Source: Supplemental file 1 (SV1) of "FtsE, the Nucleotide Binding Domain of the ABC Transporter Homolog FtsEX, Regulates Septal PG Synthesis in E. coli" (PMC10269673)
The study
The authors overproduce FtsE, the cytoplasmic ATP-binding partner of the membrane protein FtsX, in Escherichia coli and examine cell shape, division and the cell envelope.

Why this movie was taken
To follow individual living cells over time while FtsE is overproduced. The cells are E. coli MG1655 carrying GST-tagged FtsE under IPTG control, induced for about 1 h before viewing and kept on a 0.5% agarose pad with IPTG at 37 °C. Single panel, greyscale transmitted light with a relief-like look; no fluorescent marker is seen. Images were taken every 3 min for 2 to 4 h; the exact span of this clip is not stated. No clock or scale bar is visible in the frames supplied. Red arrows were added by the authors and are not explained. The black side bars are not part of the image.

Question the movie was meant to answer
Does cell shape change as these cells grow and divide, and if so, where along the cell and when?

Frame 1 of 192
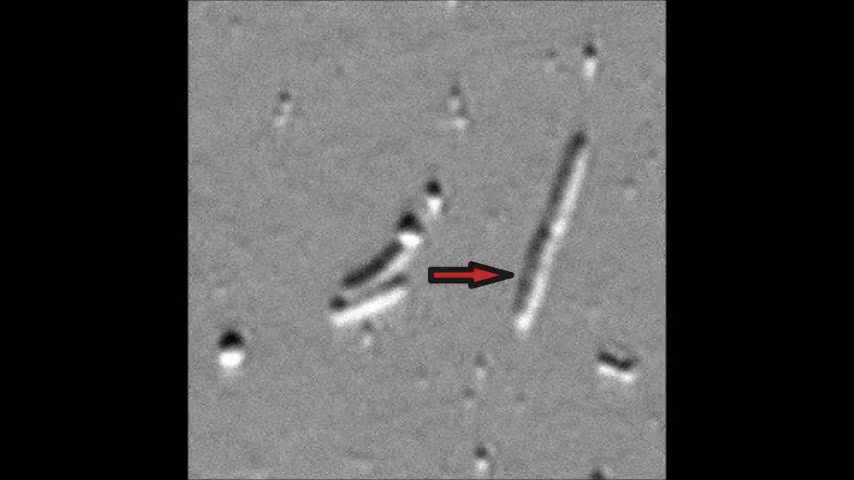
E. coli keeps its rod shape by inserting new peptidoglycan along its side walls. To divide, it gathers FtsZ and its partners into a ring, usually at midcell, that redirects wall synthesis inward to build two new poles. From earlier work, FtsE in the cytoplasm binds ATP and pairs with FtsX in the membrane. The complex helps the ring constrict and, through EnvC, switches on the amidases that cut septal peptidoglycan so daughters can part. Excess FtsE, here as a GST fusion, could upset the balance with FtsX and mistime or misplace wall synthesis and cutting; the movie asks whether shape then fails, and where along the cell.

After about an hour of induction, the cells are still rods, so their side walls hold a near-uniform width. The arrowed cell is more than twice as long as the two rods lying side by side, which suggests that it has kept elongating while division lagged. A slight break in its outline near the middle may be an early constriction or a small local widening; one frame cannot decide. The arrow points to a stretch nearer one pole, where the wall still looks smooth. The compact round bodies could be rounded cells, upended rods or debris.

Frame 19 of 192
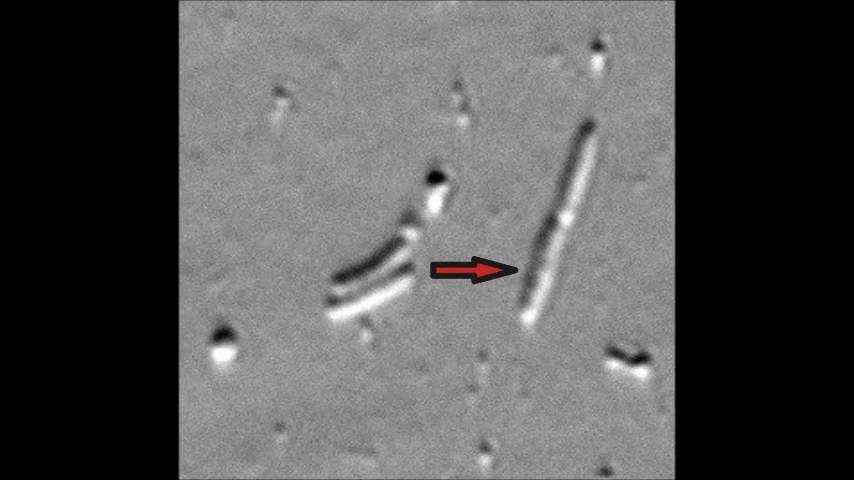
The cells are alive and still adding side wall, so excess FtsE has not stopped elongation. Allowing for a small sideways stretch of the picture, the lower of the two neighbouring rods has lengthened by about 13% with no obvious widening. The arrowed filament has gained only about 5%, so it is adding wall at less than half the rod's relative rate.

The short notched cell near the filament's lower pole has lengthened by just under a tenth, and unevenly: the lobe farther from the filament has become broader and higher in contrast, while the nearer lobe has changed little. That lobe may be swelling, or tilting off the pad as a constriction loosens the joint.

In the filament, the midcell irregularity has persisted and sharpened, which makes it a real local change in the envelope. With relief contrast, a shallow constriction, a small bulge or a slight kink between the two halves would look alike. A division site where wall synthesis has begun but constriction is stalled would fit, though FtsZ is not visible here. The halves remain joined. Beside the arrow, the edge is slightly uneven, too faintly to call a shape change.

One compact body near the paired rods has lengthened, so it is probably a tilted cell rather than debris.

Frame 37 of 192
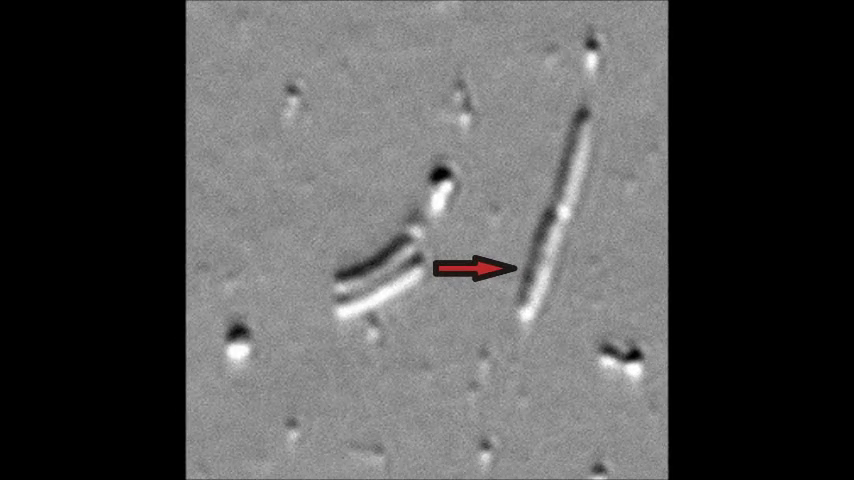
Side walls keep extending, but not equally: the lower of the paired rods has gained nearly a tenth in length with no obvious widening, the arrowed filament about 5 to 6%, and the short notched cell only about 2%. Uneven FtsE levels or different cell-cycle stages could explain the contrast between cells.

The short notched cell now looks like two distinct but unequal lobes, still joined, and only the lobe farther from the filament continues to gain a little contrast. Septal wall growing inward would fit, but so would swelling of that lobe or a sharper bend that tilts it off the pad.

The filament's midcell irregularity remains. Its two halves bend only a degree or two more than before, which favours a stalled site or fixed kink over active constriction. The filament's wall beside the arrow still shows no definite bulge.

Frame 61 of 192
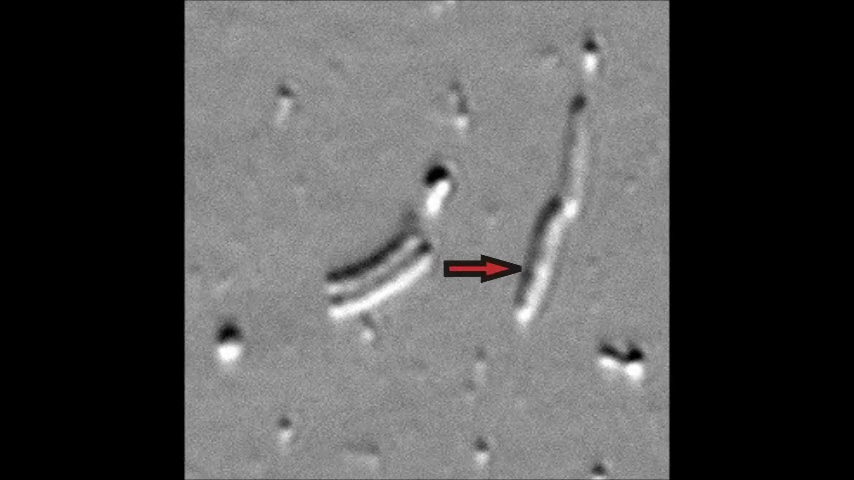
The filament's midcell site is now giving way: its two halves bend progressively out of line and the step between them sharpens, while they still touch. This corrects the earlier reading of a stalled site or fixed kink. Probably a septum is closed or nearly so, and the halves are pivoting as each lengthens against the agarose; bending of a still-continuous, weakened wall could look similar. The upper half's fading fits its turning relative to the relief contrast, so it need not mean lost contents.

Beside the arrow, near the middle of the lower half, a faint unevenness in the outline is becoming more distinct. That is where a new daughter would place its next division site, but a small bulge is equally possible.

Elongation continues: the filament has gained about 6% and the lower paired rod over 15%. The short notched cell has hardly changed, so its constriction may have paused.

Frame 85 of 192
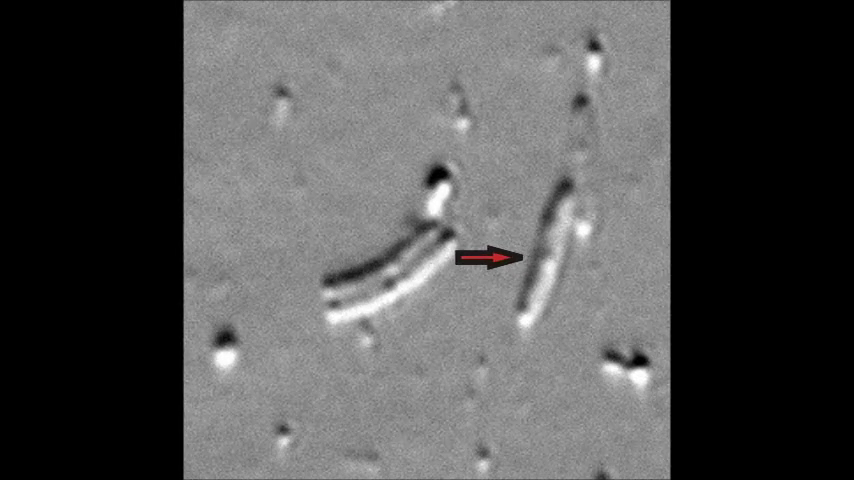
The filament has now divided at its old midcell site. The two halves no longer meet end to end: the lower daughter's new pole has slid up past the upper daughter's, so they lie partly side by side. This supports the closed septum over a bending, continuous wall, so septal cutting can finish here despite excess FtsE. It need not mean that FtsEX itself did the cutting, because E. coli has a second, NlpD-controlled amidase, AmiC, that can also separate cells (PMC7343993).

Each daughter's elongation probably drives the sliding, since both have lengthened by nearly a fifth. Their outer, old poles have stayed where they were while the new poles move past each other. Ordinary E. coli daughters also slide side by side on agar (PMC2818839), and in other strains the old pole grips the surface more strongly (PMC5856753), so the sliding need not be an effect of FtsE. The upper daughter now shows little more than its two poles because it lies along the relief direction; its growing pole-to-pole distance argues against lysis.

In the lower daughter, the irregularity beside the arrow has become a distinct step near its new midcell, probably the next division site beginning to constrict, though local widening would look similar. The lower paired rod, nearly 30% longer and more curved, also gains a mark near midcell, perhaps its own early septum. The short notched cell remains joined.

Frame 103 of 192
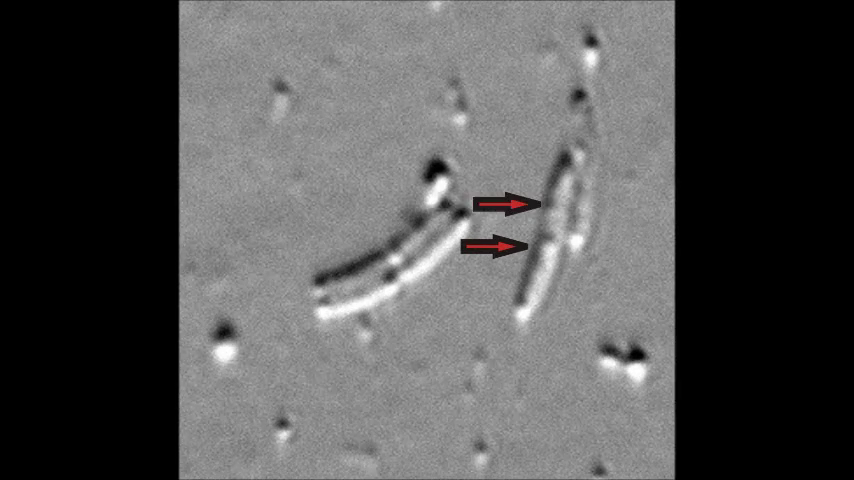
The lower daughter now shows two shape irregularities while it keeps elongating. The step at its midcell has sharpened and stayed at about half-length as the cell grew by a little over a tenth, as expected of a division site. Midway between this site and the new pole, beside the second arrow, the edge changes direction, and the wall between the arrows loses its straight, sharp outline. This may be a one-sided bulge, perhaps where wall synthesis or septal cutting extends beyond the septum under excess FtsE. A slight bend, or a second division site starting near the quarter position, would also fit.

The sister has lengthened by a similar fraction, and the two overlap further, so growth is still sliding them past each other.

The lower paired rod has lengthened by about a fifth, and its midcell mark is now a notch indenting the outer edge, which strengthens the septum reading. Its neighbour gains a faint matching mark near its own midcell, right alongside, as expected if the two cells are close in their division cycle. The short notched cell is still joined.

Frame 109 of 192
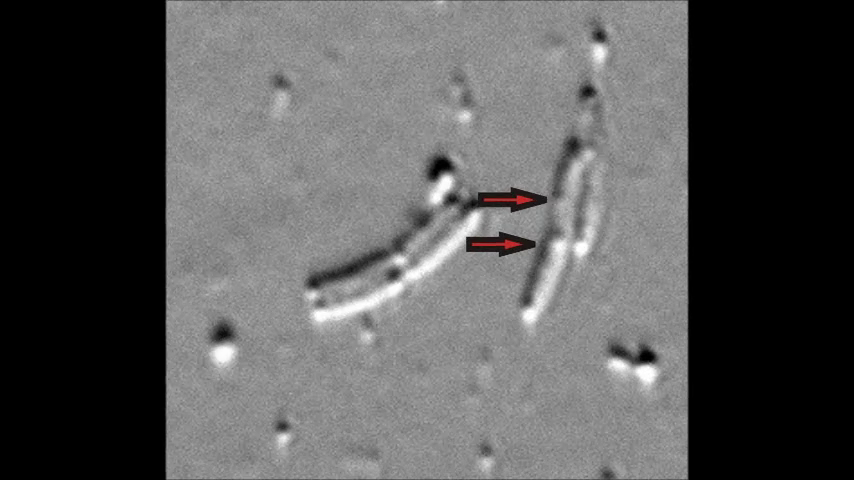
The lower daughter keeps elongating, by about 5%, while its shape change stays confined to the stretch between midcell and the upper arrow. The midcell step is sharper, and the half below it now ends in a blunter shoulder, so the two halves look more like separate compartments. This fits a septum growing inward, though a sharper kink at that site could look similar. At the upper arrow the well-defined side wall now stops abruptly, and the segment below it turns away from the cell's axis. The rest of the wall stays straight, which argues against a general loss of rod shape. Probably local wall synthesis or cutting near the septum has gone uneven, but a bend or slight bulge caused by growth against the sister cannot be excluded.

The sister has lengthened similarly and still slides alongside. In the paired rods, the lower cell's midcell notch is clearer and its neighbour now has a similar break, suggesting that both are preparing to divide. The short notched cell remains unchanged.

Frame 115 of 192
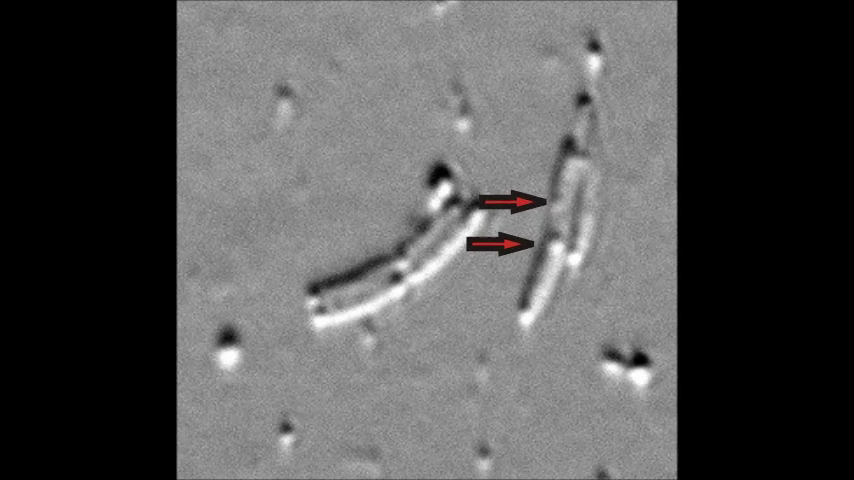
The lower daughter is still elongating, by roughly 5 to 6% once the slight shrinkage of the whole picture is allowed for. Most of the gain seems to lie above the midcell step. At the step, the lower half now ends in a more distinct, rounded shoulder, which fits a septum being shaped into a new pole, though the two halves still touch and separation cannot be confirmed.

The segment between the arrows remains the misshapen part: the side wall is again interrupted at the upper arrow, with a faint outward swelling just below it. Its persistence favours a local wall defect near the division site, but a bend pressed against the sister would look similar.

The sister has lengthened by about 4%. Its outer pole stays in place, so its lower pole is carried further past that step. The lower paired rod also keeps growing, and its midcell notch remains, so septation there probably continues. The short notched cell is still joined and essentially unchanged.

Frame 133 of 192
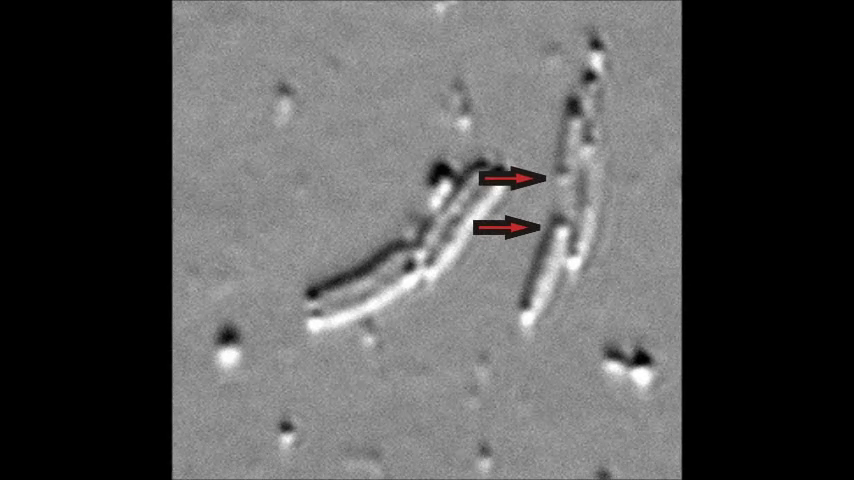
The lower daughter's two abnormal sites persist while the cell elongates by about a fifth. The midcell step stays near half-length, and its lower half still ends in a rounded shoulder touching the rest, so separation is not established. The notch at the upper arrow keeps a similar relative position as wall is added on both sides, which favours a site built into this cell's envelope over mere contact with the sister. It could be a second division site or a small wall defect; the stretch between the arrows still swells slightly on its free side, without ballooning.

The sister gains about 17%, but its growth now shows mainly at the other end. Its outer pole, which had held its place since the filament divided, moves up toward a small fixed body that has lain beyond the filament from the start, while its lower pole nearly stops beside the lower daughter. Probably the old pole's grip on the surface has given way. The sister's own off-centre mark is also exposed, perhaps an early septum.

Both paired rods now bend more sharply at their notches, and in the lower rod the inner end of one half begins to project past the other half's outer edge, so this septum is probably closed. The short notched cell has grown by only a few percent since frame 37, so it is probably arrested rather than merely paused in constriction.

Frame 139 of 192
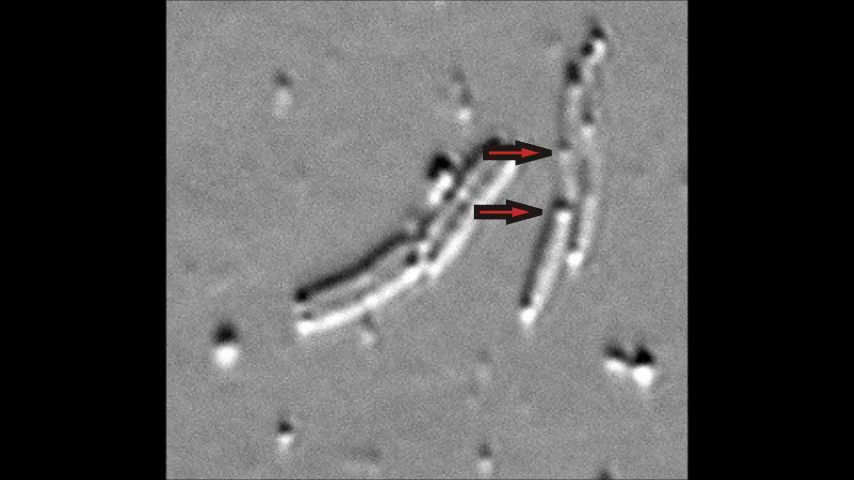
The elongating cells add roughly a tenth to their length after allowing for a slight picture enlargement, and growth now displaces segments that have apparently parted. At the lower daughter's midcell step, the lower half has a more distinct cap, and the segment above slips sideways toward the sister. A closed septum being shaped into new poles fits best, although the two remain in contact.

The segment between the arrows is longer and still aligned end to end with its neighbour at the upper notch, while its free-side swelling is less obvious. This favours a second division site, near the middle of the upper half, over a growing bulge.

The sister's outer pole slides up until it lies beside the small body beyond it, while its lower pole stays put. That body has not moved since the first frame, so it is a separate object, not a minicell pinched off by the sister.

The paired rods still bend at their notches, and the lower rod's halves remain stepped out of line; the short notched cell remains joined and nearly unchanged.

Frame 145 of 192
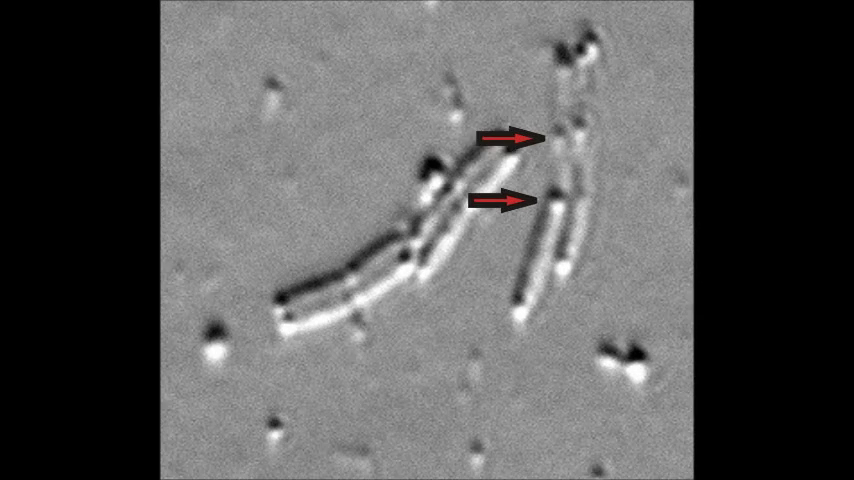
Division sites are now multiplying along the growing cells, so excess FtsE is not preventing new ones from forming. In the paired rods, the halves beyond the old notches have lengthened by roughly 8% and now indent near their own middles, where the outline was a smooth curve before. New septa starting before the earlier halves have slid apart fit best, though buckling as they push on the agarose could add to the bend. At the old midcell notch of the lower rod, one half's inner end projects further past the other, so those two have probably already parted.

The arrowed lower daughter gains about 9%, shared nearly evenly by its three segments, so wall synthesis continues along the whole cell and is not concentrated at the abnormal stretch. Its midcell cap and upper notch persist without obvious ballooning, so its shape change stays confined to likely division sites.

The lower daughter's leading pole is now almost level with the sister's outer pole. The sister gains about 7%; its outer pole hardly advances beside the small fixed body, and its lower pole starts to slide the other way. The body may be acting as a stop, so that growth pushes the free end instead. The short notched cell remains apparently arrested.

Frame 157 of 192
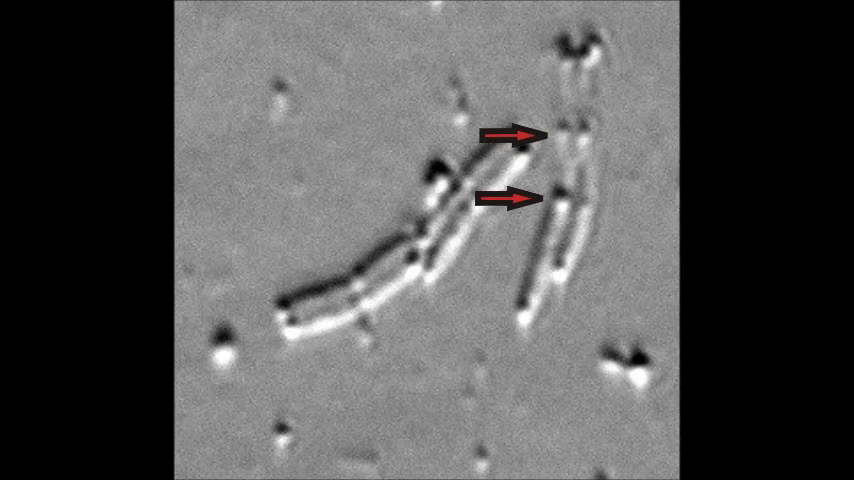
Elongation continues without any visible loss of rod width, and the strain of growth is increasingly taken up by bending at likely septa. The arrowed lower daughter gains about 5% or slightly more, shared among its segments. Its lower pole stays nearly fixed while its midcell cap, upper notch and leading pole move up by increasing amounts, and that leading pole is now level with the sister's. This supports wall being added all along the cell, with the abnormal outline still confined to the same two sites.

The sister changes shape most: its lower end swings in against the lower daughter, and a bend sharpens beside the lower arrow, where its lower segment now ends in a clearer shoulder. A septum acting as a hinge fits best, perhaps with adhesion drawing the segments together; buckling of a continuous wall would look similar.

The paired rods lengthen by about 4%, with their bends and notches little changed. The short notched cell still appears arrested.

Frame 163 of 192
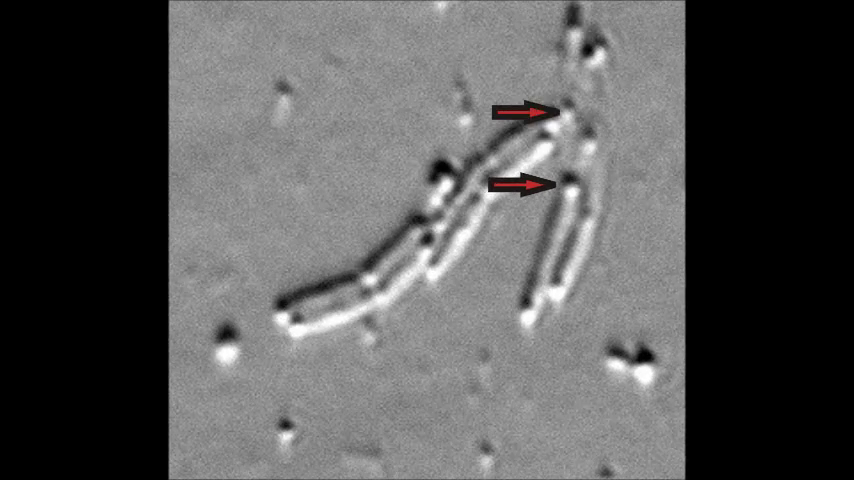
Growth now moves apart cells that had still been touching. In the lower paired rod, the cap at the old midcell notch slides past the adjoining half's end, so the two overlap more. This repeats how the arrowed filament's daughters parted and favours completed septation over the buckling of one continuous wall.

The arrowed lower daughter's lower half and the stretch between the arrows each gain about 12%, so wall synthesis remains active on both sides of its midcell site. Its midcell cap and upper notch persist without clear ballooning. Its leading pole now projects well beyond the sister's. The sister gains about 11%, but its outer pole stays beside the small fixed body, so nearly all of this growth drives its lower pole the opposite way.

The paired rods' leading ends have extended by a similar fraction and now reach the lower daughter near the upper arrow. From here on, pushing or adhesion between neighbours could also distort that site, although its notch came before the contact. The short notched cell still appears arrested.

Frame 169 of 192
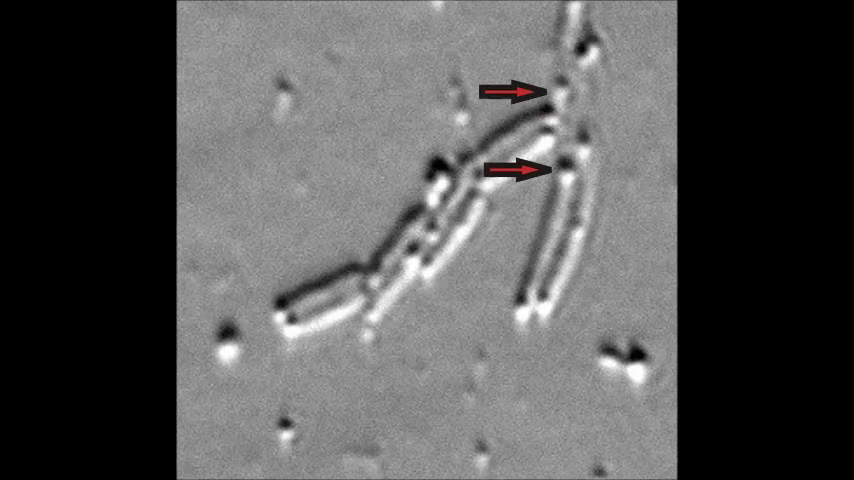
A third separation now happens, at one of the newer sites. In the lower paired rod, the outer half parts at the bend first seen around frame 145. Its inner segment slides outward almost as a unit, and its new pole swings free of the neighbouring segment's end. Such abrupt movement fits stored growth strain being released once the last septal wall is cut, so excess FtsE still allows this cutting here; peeling of segments that had already divided is possible. The upper rod bends more sharply at the matching site, and the other half of the lower rod also kinks near its middle, so these sites probably follow the same course.

The arrowed lower daughter gains about 5% in its lower half and perhaps 10% between the arrows, and its leading pole leaves the field. Growth carries the upper notch past the paired rods' tips, yet it persists, which argues against contact alone shaping it. The sister's lower pole slides nearly level with the daughter's. The short notched cell still appears arrested.

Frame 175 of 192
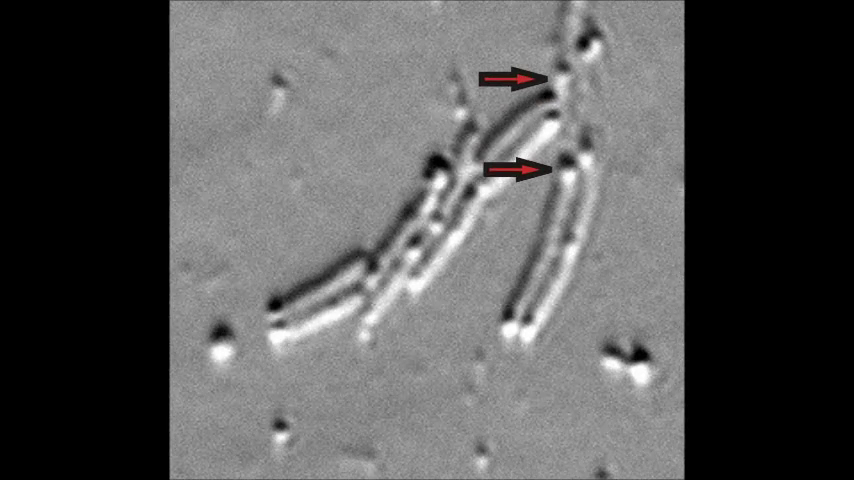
A fourth separation now occurs, in the half of the upper paired rod nearer the arrows. At its sharp bend the inner segment parts from the outer one, and its new pole slides out past the outer segment's base on the free side. The matching site in the lower rod steps out of line at the same time, and at the opposite end the upper rod's outer segment does the same beside the site that opened in the lower rod one interval earlier. These sites lie near the middles of the four halves and give way within an interval or two of each other, as expected if sister cells share a division schedule. Excess FtsE therefore still allows repeated septal cutting.

Growth drives these displacements: the arrowed daughter's lower half, the stretch between the arrows and the sister's lower segment each lengthen by roughly 10 to 12%. The lower daughter's lower pole, fixed since the first frame, now moves away from the arrows together with the sister's, so its hold on the surface has probably given way. The abnormal sites persist without ballooning. The paired rods' tips advance with the upper notch, so contact could still help distort it. The short notched cell remains arrested.

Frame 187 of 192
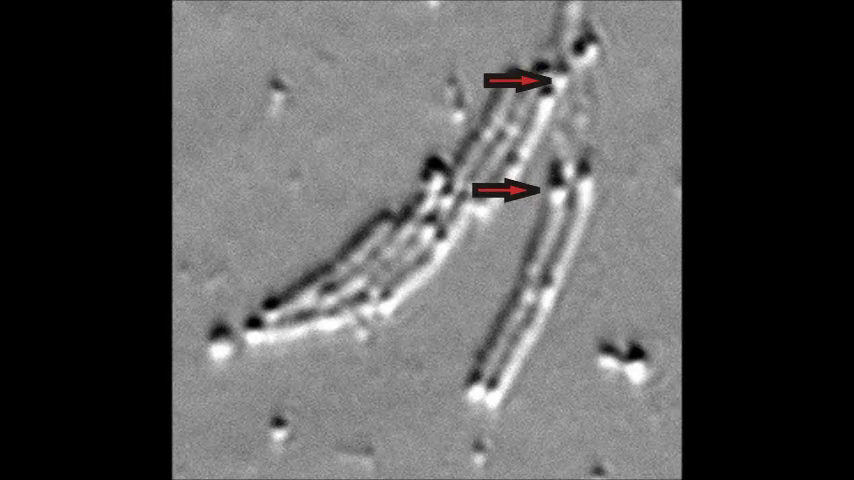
Growth and septal cutting now turn the paired rods from end-to-end chains into a bundle of separate cells. At the end nearer the arrows, the upper rod's inner segment, already parted, slides up beside the outer one to nearly its full length. In the lower rod, the outer segment's new pole swings out past its neighbour, and at the far end the upper rod's outer segment slides up along the free side of its inner partner. Both of these sites had kinked beforehand, so they are probably the fifth and sixth separations. The inner segments that stuck out swing in to lie parallel, relieving the bends; lateral adhesion may help, as in other E. coli microcolonies.

The arrowed daughter also completes its midcell division. The segment between the arrows now shows its own rounded lower end, lying beside the lower half's cap, between it and the sister, so the old step has become two poles sliding past each other. The lower half lengthens by about a third without ballooning and gains a new mark near its middle, beside the one in the sister's lower segment. Both are probably next septa. Their lower poles move together, away from the arrows. The upper notch stays aligned end to end and has not visibly parted.

No rod balloons. The short notched cell stays joined and arrested, with one lobe clearly broader than the other.

